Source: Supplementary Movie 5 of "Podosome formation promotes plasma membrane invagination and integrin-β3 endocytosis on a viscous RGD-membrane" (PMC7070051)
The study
The authors plate fibroblasts on a fluid supported lipid bilayer carrying RGD peptide, a ligand for integrin-β3, and study how integrin-β3 is handled at podosomes. A podosome is a small adhesion, about 0.5–2 µm across, with an F-actin core and a surrounding ring of integrins and adaptor proteins.

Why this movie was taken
To follow two membrane-associated proteins in the same living cell. BIN1 is an N-BAR domain protein that senses membrane curvature; DNM2 (dynamin 2) is a GTPase involved in membrane fission. One REF52 rat embryonic fibroblast is shown in four greyscale panels, left to right: BIN1 (BIN1-mCherry), DNM2 (DNM2-GFP), F-actin (BFP2-UtrCH) and RGD (fluorescently labelled on the bilayer; dye not stated for this movie). No knockdown or drug is mentioned. The white box marks the same region in every panel, about 4 µm wide, given as an example of a podosome adhesion. Stated interval 2 s; the printed clock runs from 0 to 450 s. Scale bar 5 µm.

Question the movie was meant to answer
Where and when do BIN1 and DNM2 appear relative to each other, to F-actin and to the RGD adhesions?

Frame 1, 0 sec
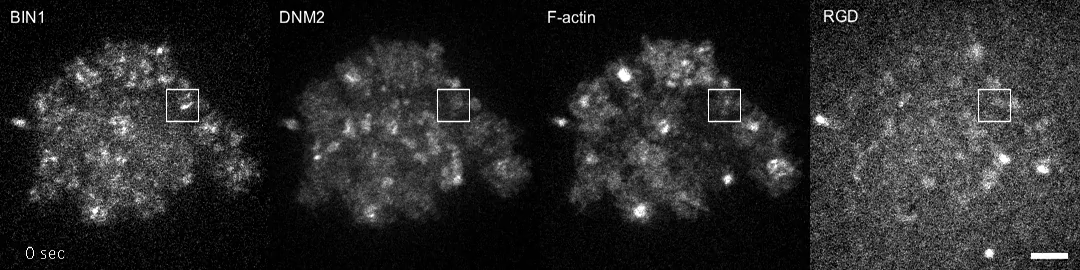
This fibroblast is gripping a ligand that cannot hold still. RGD on the fluid bilayer binds integrin-β3 but slides laterally, so the cell can cluster it yet cannot build lateral traction against it [PMC4846324]. In other work on such bilayers, fibroblasts build podosomes instead of focal adhesions: branched actin polymerizes into a core that pushes on the membrane, ringed by integrins and adaptors. BIN1 binds and bends curved membrane and can bind dynamin through its SH3 domain; DNM2 can constrict and cut membrane necks, and also acts on actin. The experiment asks whether these two proteins arrive together at the adhesions, and whether before or after actin.

The cell is already spread, with a lobed margin, and it carries two kinds of adhesion. Around the margin, dense actin foci also hold BIN1 and, at several sites, DNM2. In the interior, chains of DNM2 patches lie on small RGD clusters that mostly lack BIN1 and an actin core, so DNM2 alone does not mark a podosome. One bright RGD spot lies beyond the cell, so brightness alone does not prove adhesion either. The boxed site is not empty: BIN1 forms a bright streak there over a small RGD cluster, with faint DNM2 and a faint actin spot. The cell has therefore already gathered ligand here, and one frame cannot say which protein came first.

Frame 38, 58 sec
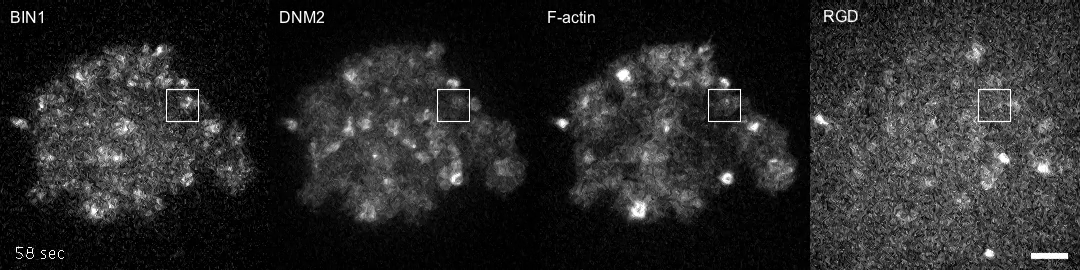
The cell is remodelling individual adhesions rather than moving as a whole. The clearest case is near its lower right edge, where a small, already bright actin focus widens and by 58 s is dimmer in its middle, while DNM2, first part of an elongated patch, gathers into a compact ring with a dim centre. BIN1 also becomes clearer there, as a ring. This fits a podosome whose core is being fed by actin polymerization, with both proteins probably gathering on the curved membrane around it. Actin and DNM2 were already there at the start, so this site does not show which arrived first. A clustered RGD patch lies against and partly under it without an obvious rise, so ligand clustering there predates this change.

Actin and DNM2 also strengthen together at a focus in the notch just above the box. Inside the box, the adhesion is starting to reorganize before any strong core exists. BIN1 keeps its level but bends from a streak into a crescent, and the RGD cluster under it begins to open at its centre, at the faint actin spot, leaving a small ring of ligand by 40 to 58 s. DNM2 and actin have barely risen, so a pre-existing ligand cluster is being hollowed out early in podosome assembly here.

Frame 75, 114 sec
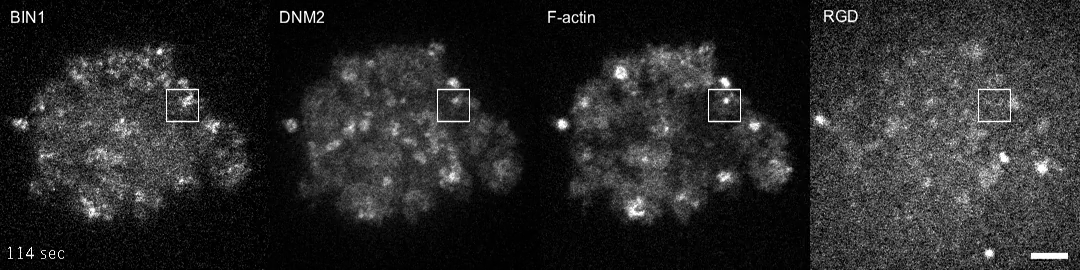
A podosome core is assembling inside the box, in the middle of an existing RGD cluster. The faint actin spot there starts to brighten at about 70 s, is half-way up by about 90 s, and is a compact dot by 104 to 114 s, probably a young core fed by branched polymerization. BIN1, whose crescent had stayed at a steady level, now rises on and beside the core, half-way at about 103 s, and DNM2 follows almost with it, at about 108 s. The order of recruitment is therefore actin first, then BIN1 and DNM2 together some 15 s later, even though low levels of all three were there from the start.

The RGD cluster meanwhile turns into a ring with a dark centre exactly at the core, and the hole deepens as actin grows. Ligand is thus leaving the core site while it lingers at the rim, where podosome integrins are expected. It may slide aside or be taken into the cell, and this movie cannot separate the two.

The lower right podosome goes the other way: its compact actin focus dims and spreads, and its BIN1 and DNM2 rings break into irregular patches. Bright RGD spots nearby persist, so core turnover there does not require those ligand clusters to disperse.

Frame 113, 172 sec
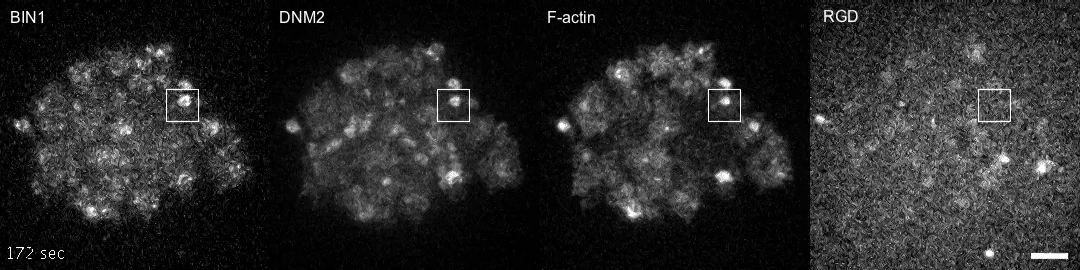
The boxed adhesion is maturing. Its actin core thickens steadily from a tiny dot into a bright focus, while BIN1 gathers from a patch beside the core into a compact spot on it by about 152 s. DNM2 builds up alongside and goes on rising after BIN1 levels off, so it is clearly strong by 172 s. The three signals now coincide. Probably the growing core deforms the membrane around it, favouring BIN1 binding, and BIN1 then helps hold DNM2. In the same study's companion movie, DNM2 gathers less at podosome cores after BIN1 knockdown, which supports that step, but timing in this cell alone cannot prove it.

As the proteins concentrate, the cell clears ligand from the spot. The RGD signal under the core is now well below that of the bilayer around it, and the ring of RGD that encircled it has faded almost to background. The whole local cluster has therefore been dispersed or taken in, not just pushed to the rim.

The lower right site was not ending: its actin recondenses into a bright focus from about 150 s, and DNM2 and BIN1 concentrate with it. Podosome cores are known to fluctuate like this. The RGD patch overlapping this podosome persists but becomes fainter under the core, so the core can probably rebuild on an existing ligand cluster while partly clearing it.

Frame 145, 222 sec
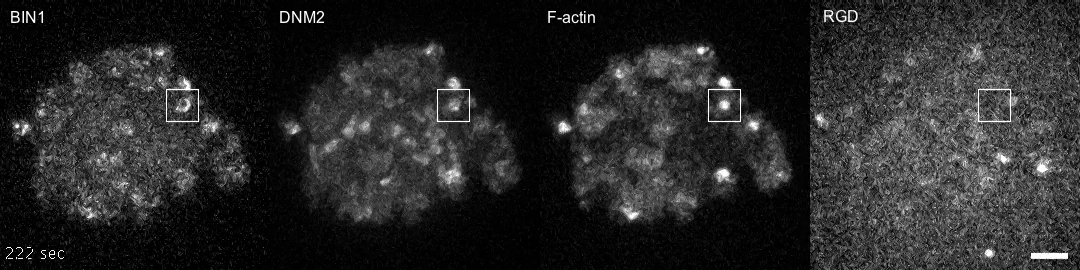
The boxed podosome is separating into a core and a surrounding membrane zone. Its actin focus stays compact and bright, while BIN1, which sat on it as a filled spot, opens from about 180 to 200 s into a ring with a dim centre. The ring widens from roughly 1.0 to 1.4 µm across and is incomplete but clear by 222 s. BIN1 is therefore being redistributed to the core's rim rather than simply lost. The widening core probably pushes the membrane up or aside, leaving the curvature BIN1 prefers around its flank; the earlier spot may have been a ring too small to resolve.

DNM2 does not follow in step: at the core it holds until about 190 s, well after BIN1 has begun to leave, then weakens by about a fifth while actin holds, leaving a fainter spot with a hazy surround and no equally clear ring. Dynamin enrichment is thus not locked to core brightness or to BIN1's position.

The bilayer under the core stays depleted of RGD, with no ligand ring left around it, and the podosome just beyond the box on the right margin also sits over a dark RGD hole. At both sites BIN1 remains around the core after ligand has been cleared, so BIN1 does not need a dense RGD cluster to stay. The lower right podosome keeps a strong actin core as its BIN1 loosens into pieces and its DNM2 slips slightly.

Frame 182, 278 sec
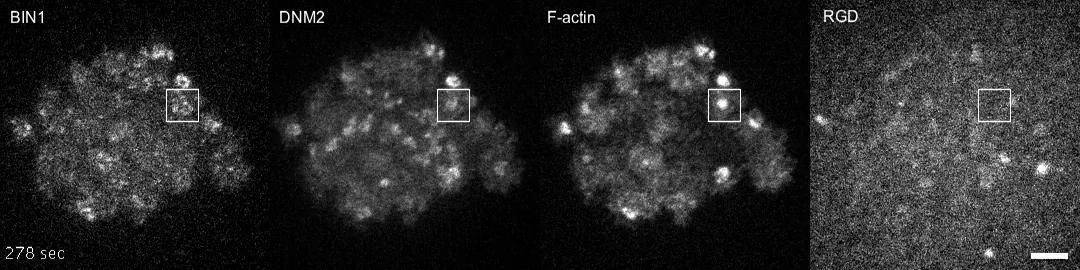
The boxed podosome is losing its ordered BIN1 coat while keeping its core. Its BIN1 ring, still recognizable at 230 s, breaks from about 240 s into dim puncta scattered around the core. DNM2 does not fall further but stays as a broad haze over and around it, and F-actin stays compact and bright throughout. Once built, this core evidently does not need an organized BIN1 ring to persist over tens of seconds. The curved membrane at its flank may be flattening or being remodelled so that BIN1 lets go, but membrane shape is not imaged here.

The podosome in the notch just above behaves differently: BIN1 becomes a clearer, nearly closed ring by 260 to 278 s, while DNM2 and actin remain strong, and a hole in RGD deepens inside that ring. Neighbouring podosomes thus cycle independently, which argues against bleaching or a cell-wide loss of either protein as the cause.

In the box, the RGD hole stays under the core and stretches with it. Ligand exclusion therefore follows the actin core rather than the BIN1 ring, since BIN1 scatters while the hole remains.

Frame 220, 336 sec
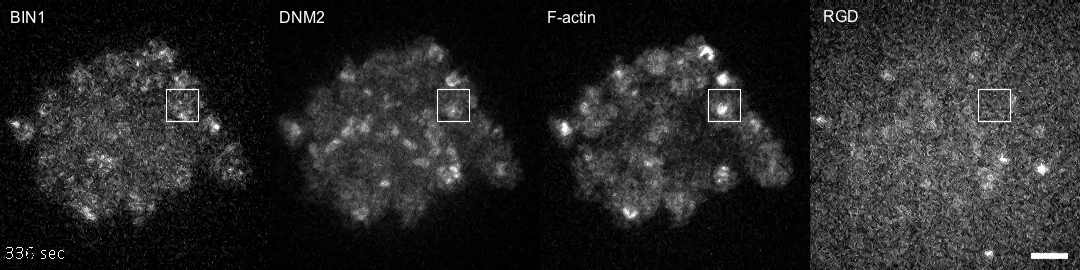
The notch podosome is now losing its coat in the way the boxed one did. Its BIN1 ring, clear at 278 s, thins and breaks into weak patches over the next 20 to 40 s, and DNM2 falls by about a third, yet its actin core stays compact and bright, and RGD remains depleted under it. A second core outlasting strong enrichment of both proteins suggests a recurring stage, in which polymerization probably maintains the core after the flanking membrane is remodelled.

In the box, the core persists and looks broader and less regular by 336 s. BIN1 remains as shifting puncta without a stable ring, and DNM2 as the same hazy spot. The RGD hole under it starts to fill from about 300 s, the first sign that the adhesion is relaxing. The right-margin podosome beside it does this faster: its actin core dims from about 280 s and its RGD hole is gone soon after, while BIN1 stays.

Elsewhere actin is rearranged without vanishing. At the cell's upper right corner it has spread into a horseshoe around a persistent RGD cluster. At the lower right, from about 280 s, the core dims and spreads while DNM2 remains as a patchy, partly ring-like cluster on a lasting RGD patch. DNM2 can therefore outlast a compact core, perhaps held by membrane or residual actin.

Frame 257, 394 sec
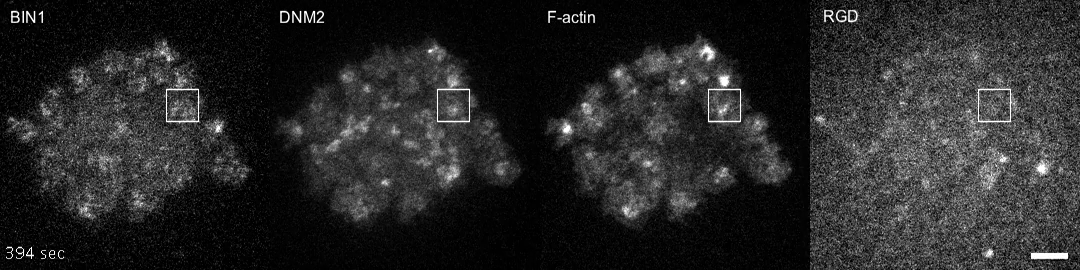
The boxed podosome core is now coming apart, well after its BIN1 ring dispersed. Its F-actin dims steadily from about 340 s and elongates, and by 394 s it is an uneven streak with weaker pieces. Disassembly or severing has probably begun to outpace polymerization, although the core could still recondense as the lower right one did earlier. BIN1 remains as puncta without a ring, and DNM2 shows only a modest spot near the core, so the core breaks up without a strong burst of either protein. Ligand returns as actin leaves: the RGD hole closes by about 350 s, and RGD then rises slightly above the surrounding bilayer, so clearing of the ligand is reversible.

A new core is being built at the same time near the upper edge, on an RGD cluster present since the start. Actin there climbs from about 340 s into a compact dot by 394 s, BIN1 and DNM2 are just beginning to rise on it, and the RGD cluster fades as they do, repeating the early sequence seen in the box.

The notch core stays compact, so actin loss is local, not cell-wide. At the left edge, BIN1 and DNM2 weaken while a bright actin core remains, another case of the core outlasting its coat. The lower right site is still low in compact actin yet keeps a DNM2 patch, and the diffuse RGD cluster there persists.

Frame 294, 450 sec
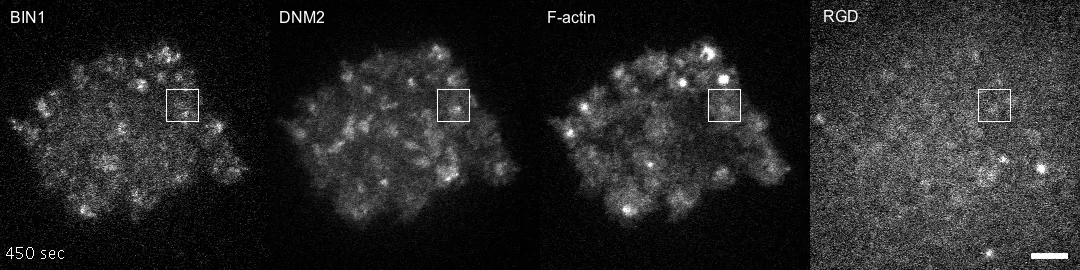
The boxed podosome has finished coming apart: its actin streak fades through about 420 s into a loose, dim patch by 450 s, with no recondensation. Core loss is probably disassembly without renewed nucleation. A small DNM2 spot is clear in the box at the end, with weak BIN1 puncta nearby, and RGD has gathered again into a small cluster there, brighter than the bilayer around it. The site has thus returned to something like its starting state, ligand and DNM2 without a strong core.

Near the upper edge, the young actin focus becomes a bright, compact core by about 412 to 420 s. Actin is half-way up at about 395 s, BIN1 at about 398 s and DNM2 at about 404 s, so the two proteins again follow actin closely, and BIN1 is a compact spot on the core by about 410 to 420 s. The RGD cluster that occupied this spot is erased over the same half minute. Two podosomes have now formed on ligand clusters in the same order, with loss of ligand as the core grows.

The notch core persists, while the lower right site keeps its DNM2 and RGD patches without a compact core. Across the movie BIN1 concentrates at actin-based sites, whereas DNM2 also stays on interior RGD clusters that lack both BIN1 and a core, and each podosome cycles on its own schedule.

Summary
The fibroblast binds RGD that slides in a fluid bilayer, so it cannot build lateral traction, and it forms dynamic podosomes around its margin. Each probably grows an actin core by branched polymerization, deforming the nearby membrane where BIN1 and, at most sites, DNM2 gather. In the interior, DNM2 also sits on RGD clusters that mostly lack BIN1 and a core.

The boxed site starts as a small RGD cluster with a BIN1 streak, faint DNM2 and a faint actin spot. The RGD cluster opens at its centre from about 40 to 60 s. Actin is half-way up at about 90 s, BIN1 at about 103 s and DNM2 at about 108 s. By 172 s all three coincide over bilayer depleted of RGD. BIN1 opens into a ring from about 180 to 200 s, which breaks up from about 240 s, while DNM2 settles into a haze. The core dims from about 340 s and is gone by 450 s, and RGD refills and gathers again.

Other podosomes run on their own schedules. The notch core outlasts its BIN1 ring, the lower right core dims, rebuilds and dims again on a lasting RGD patch, the right-margin core fades while BIN1 stays, and an upper-edge core forms at about 395 to 420 s as its RGD cluster vanishes. The cell stays spread throughout.

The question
The movie answers much of it. Where: BIN1 concentrates at actin cores, first as a spot and then, at several sites, as a ring at the core's rim (box, about 180–230 s; notch, 260–278 s). DNM2 joins it at many cores but is nearly absent from the strong right-margin core, and it is also found on interior RGD clusters without BIN1. When: at the two cores seen forming, actin rises first, and BIN1 then DNM2 follow within about 20 s (box 90, 103, 108 s; upper edge 395, 398, 404 s). BIN1 and DNM2 are too close to rank firmly, and low levels of all three precede the rise in the box. RGD: a cluster is there before the core, a hole opens in it as actin grows, and in the box the hole refills as the core falls apart. These RGD changes are weak and show only over about 20 s of signal, not in single frames.

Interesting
1. Cores and coats can separate. The boxed core starts to fade about 100 s after its BIN1 ring breaks, and the notch core likewise outlasts its ring, but at the right margin BIN1 outlasts the core. BIN1 may serve a membrane-remodelling stage rather than core maintenance. Moderately sure; acute BIN1 removal before or after core formation would test it.

2. BIN1 changes from spot to ring while actin stays compact, and a companion movie of another cell shows the same step. BIN1 may follow curvature at the core's flank, or the core may exclude it; a small ring could also have been unresolved earlier. The change is clear, its cause uncertain. Super-resolution imaging of membrane shape with a curvature-binding BIN1 mutant would help.

3. The cell empties RGD from under the core and, in the box, lets it return. The ligand may be taken in, as the companion movie of RGD above the adhesion plane suggests (RGD rises there as it falls below), or swept aside, or the core may indent the bilayer. Clearing is not a simple shadow of actin, since the lower right core stays bright over remaining RGD. The loss and return are clear in the box, the route is not. Imaging RGD above the membrane with BIN1 and DNM2, then blocking dynamin, could test it.

